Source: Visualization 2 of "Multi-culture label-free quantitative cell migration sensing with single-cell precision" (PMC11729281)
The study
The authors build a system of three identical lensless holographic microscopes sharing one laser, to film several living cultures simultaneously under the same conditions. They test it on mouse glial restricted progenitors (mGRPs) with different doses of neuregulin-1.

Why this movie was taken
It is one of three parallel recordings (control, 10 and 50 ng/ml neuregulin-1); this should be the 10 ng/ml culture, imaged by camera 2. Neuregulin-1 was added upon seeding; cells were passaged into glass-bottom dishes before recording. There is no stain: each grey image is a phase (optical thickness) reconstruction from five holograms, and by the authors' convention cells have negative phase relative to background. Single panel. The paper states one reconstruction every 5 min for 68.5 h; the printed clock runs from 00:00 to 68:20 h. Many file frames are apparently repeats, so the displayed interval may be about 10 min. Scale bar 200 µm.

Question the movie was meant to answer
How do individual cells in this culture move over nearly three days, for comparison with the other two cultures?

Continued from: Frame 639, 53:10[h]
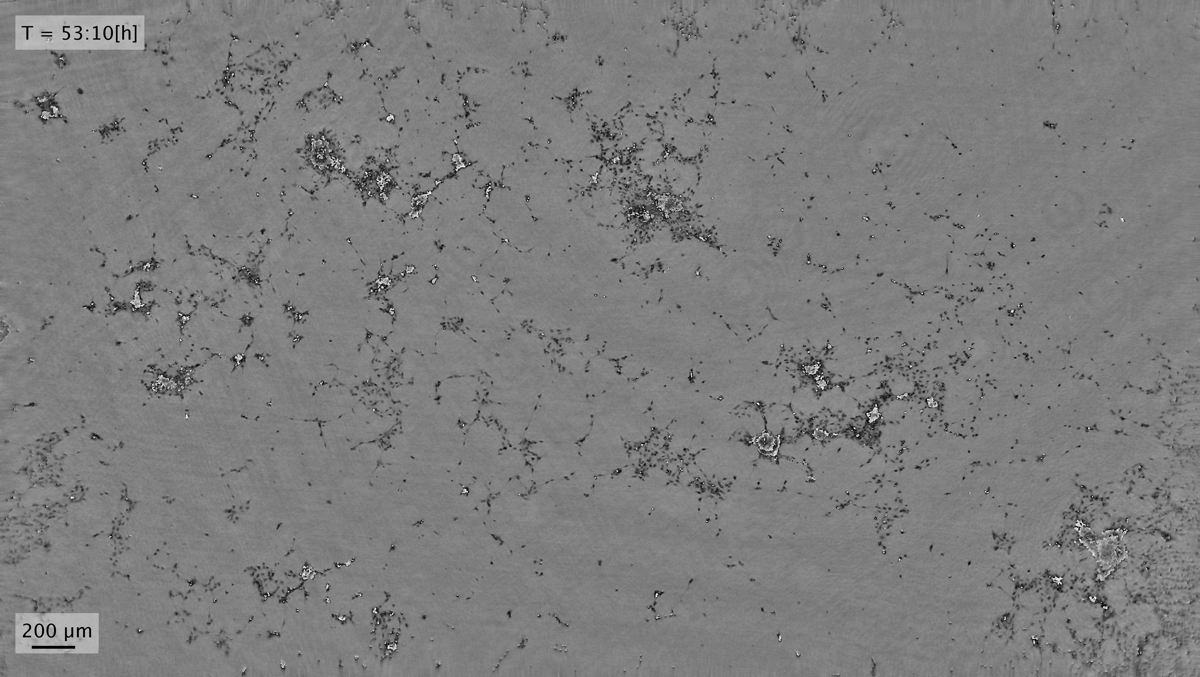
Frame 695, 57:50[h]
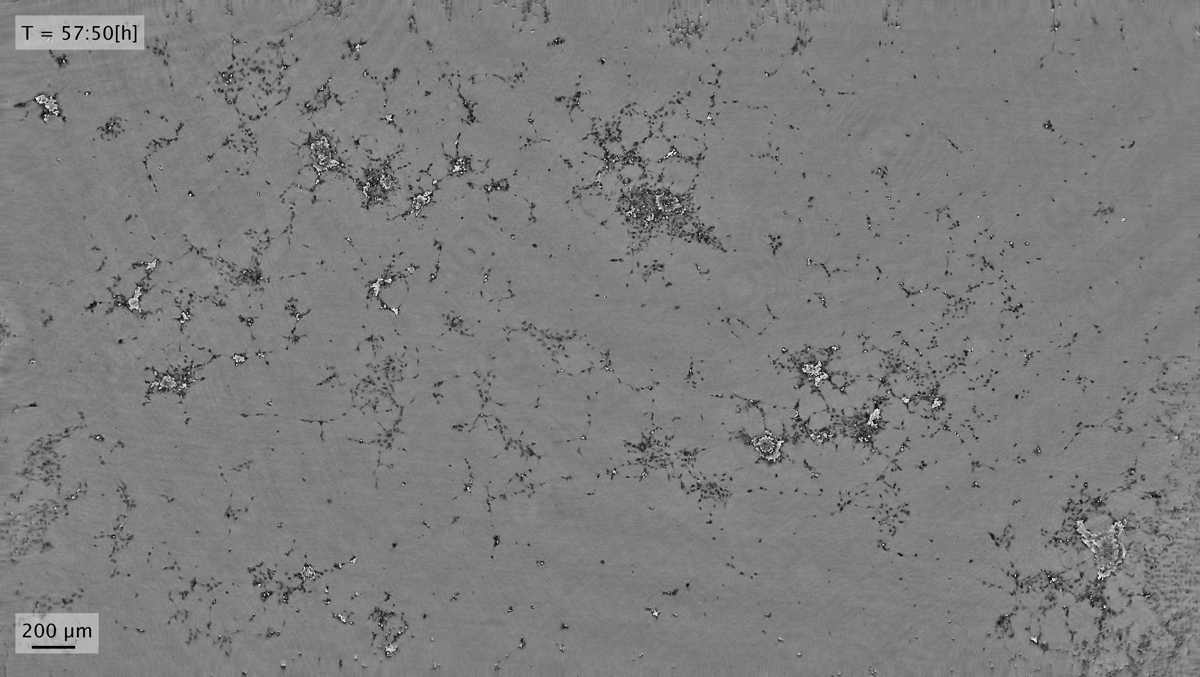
Tension within the progenitor clusters is now breaking weak links and drawing loose cells into files between tighter nodes. In the upper-left group, the oblique strand shortens, and its link to the upper bead thins into separate small beads by about 55:40 and has parted by 56:40; the strand then stays a separate compact node. I was therefore wrong that anchored ends would hold it taut; actomyosin contraction probably exceeded the strength of that narrow contact. The loose group to the bead's right gathers into a short, dense body by 56:20, and the lobed body loses its bridge to its neighbour by the end. The old-chain node instead incorporates nearby pieces below it and thins into a hook, probably stretched between adherent ends.

The upper-central cluster splits its behaviour: its upper cells align into strands around open gaps, while its lower patch becomes denser and tapers to a point. The lower-right wedge regains a sharply edged, cup-like core, with its two horns clear from about 54:40, so its loosening was temporary, though wrapped phase may exaggerate this. Scattered cells still rearrange only locally.

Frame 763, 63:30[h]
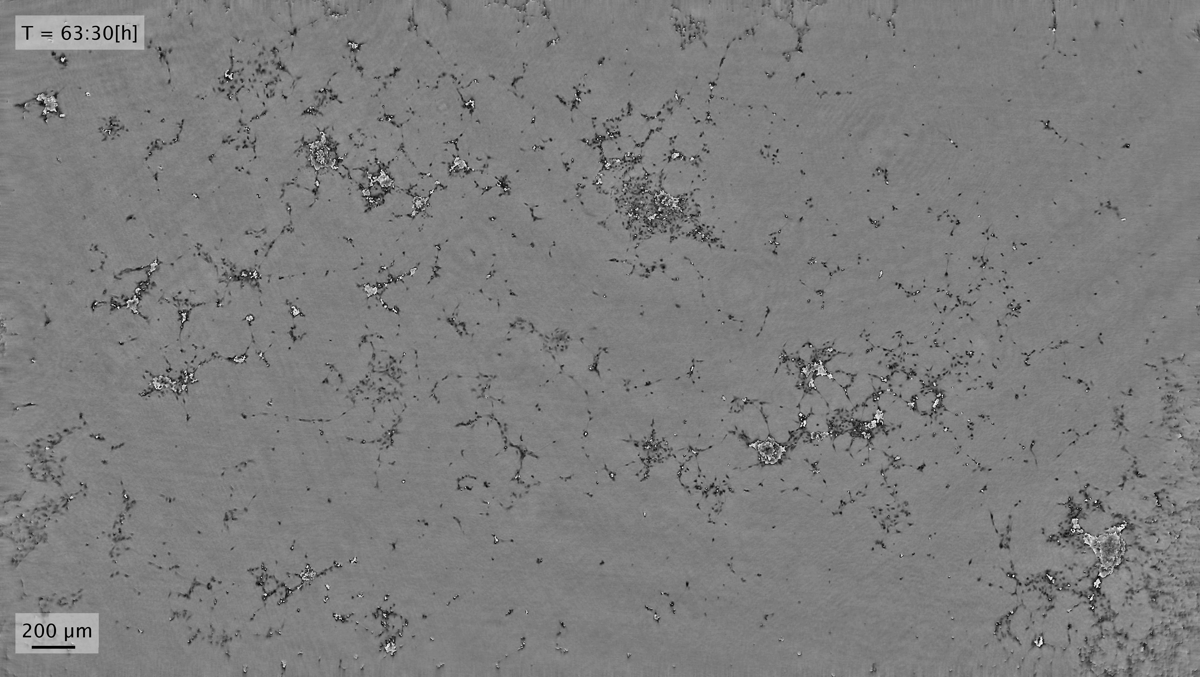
Cohesion is now gathering the loose cell groups, while the largest upper-central patch gives way to substrate grip. In the sparse patches below the upper-left group, a long, loose file draws toward one end by about 60:40 and stays a small, dense cluster. Beneath it, scattered cells join into a narrow, branched strand over the same period. Contact adhesion and actomyosin tension probably pull neighbours together over these short distances, without visible recruitment from afar.

In the upper-left group, a mottled clump regains a thick core by about 60:40 and keeps it. The old-chain node's hook persists to about 62:40, then its lower tail breaks up while the opposite arm remains, so its adherent ends did not hold equally.

The upper-central lower patch turns granular and its taper shortens, reversing the densening I noted at 57:50; its cells are probably flattening, though wrapped phase could contribute. The lower-right core narrows into a Y shape. Division remains unresolved.

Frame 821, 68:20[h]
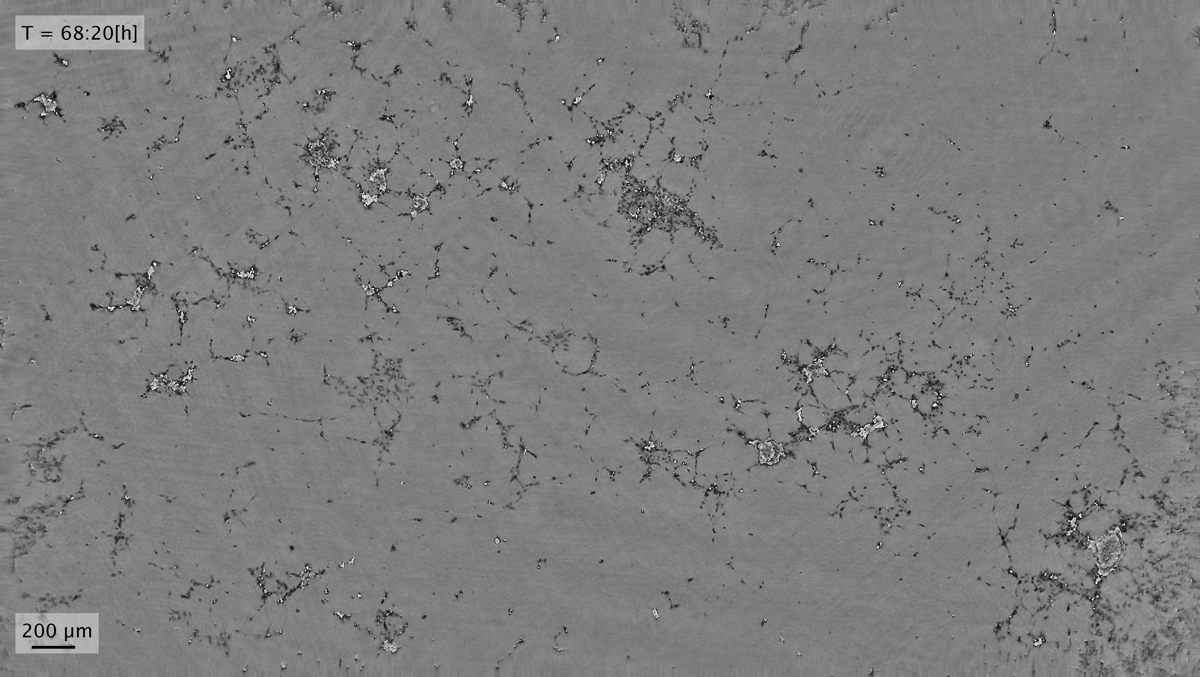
The progenitors end the recording as a tension-shaped network: cohesion links neighbouring groups into files and arcs, while substrate grip keeps them from collapsing into one mass. To the left of the right-central cluster, loose clumps join the edge of the dense small-cell patch through slender files, but a gap to the round body remains and a thin process from that body shortens late. The small patch near the centre and its neighbour likewise become an arc around open substrate. Cells are probably adhering end to end and pulling against anchored neighbours, although directed travel remains unresolved.

The lower-right Y-shaped core rounds up gradually as its upper arm thins and separates into beads, probably because contraction exceeded that contact's strength. Beside it, slender files of scattered cells reach into the open substrate. In the upper-left group, one bead loses its thick core while its neighbour thickens, though wrapping could exaggerate both. The upper-central patch regains its taper, so the shortening I noted at 63:30 was temporary.

Nearly three days have left much substrate open, and the gathering into files has widened the cell-free spaces. Proliferation remains unmeasured, and only the parallel dishes can reveal a neuregulin effect.

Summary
Glial progenitors crawl by actin-driven protrusion and integrin grip, while cell–cell adhesion and actomyosin tension pull neighbours together. The culture's behaviour fits a shifting balance between the two, though these forces are inferred from shape. At 00:00 cells lay scattered or in branched strands. By about 05:10 the upper-left strands had contracted into compact bodies while the left cluster and many small clumps loosened. Until about 20:00 clusters changed on their own schedules, and the largest rounded bodies lost inner wrap contours, as flattening would cause. From about 20:00 to 25:00 most clusters loosened together, then re-thickened by about 32:00. From about 36:30 clumps became nodes joined by files, and by 45:40 loose scatter had formed arched files. Links then merged and broke repeatedly, and at 68:20 a sparse network remained, with a flatter, mottled upper-central patch. The main clusters stayed near their starting places. Wrapped phase and defocus make thickness changes less certain than changes in outline or connection.

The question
Individual cells mostly wander locally. Isolated bodies, followed automatically, moved a median of 5–7 µm in an hour and the fastest tenth 16–24 µm, with the highest values at about 24–32 h. Those that clearly moved ended typically 20–24 µm from their start after 6 h, because they turned often. A few went much farther: one cell near the right margin ranged about 310 µm in 18 h, along a winding path. No shared direction or large-scale filling of open substrate was evident. Cells in crowded groups could not be followed and could exchange places unnoticed. By the same measure the two parallel dishes gave 6-h medians of about 13–17 µm, so this culture was somewhat more motile. One dish per dose, different densities, some debris among the followed bodies and inferred dose labels prevent assigning this to neuregulin.

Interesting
1. Upper-left and left clusters were at or near their least thick at about 21–25 h, when the upper-central core also thinned briefly; all were thicker again by 32 h. The two parallel dishes showed no such dip, so a signal or condition within this dish may have acted on otherwise independent clusters. I am confident of the timing, unsure of the cause. Replicate dishes, medium exchange, and ROCK or myosin inhibition with confocal height measurement would test this.

2. Scattered cells formed files and arcs late (45:40, 68:20), and strongly elongated isolated bodies became commoner, from about 5–8% early to 11–14% after 55 h. Contact-guided movement, deposited matrix or early maturation could explain this. I am confident of the pattern but not its cause. N-cadherin blockade, matrix staining and A2B5, O4 and GFAP staining could separate these.

3. Separately visible bodies rose by almost half to about 28:00, then returned to the starting number by 68:20, while the share of the field more than about 55 µm from any cell grew from about 30% to 43%. Opening and re-gathering of clumps could explain this without net growth; division balanced by loss could too. One isolated cell probably divided at about 28:00. I am confident of the rise and fall, unsure of its source. Nuclear-labelled tracking with EdU and a death marker would help.

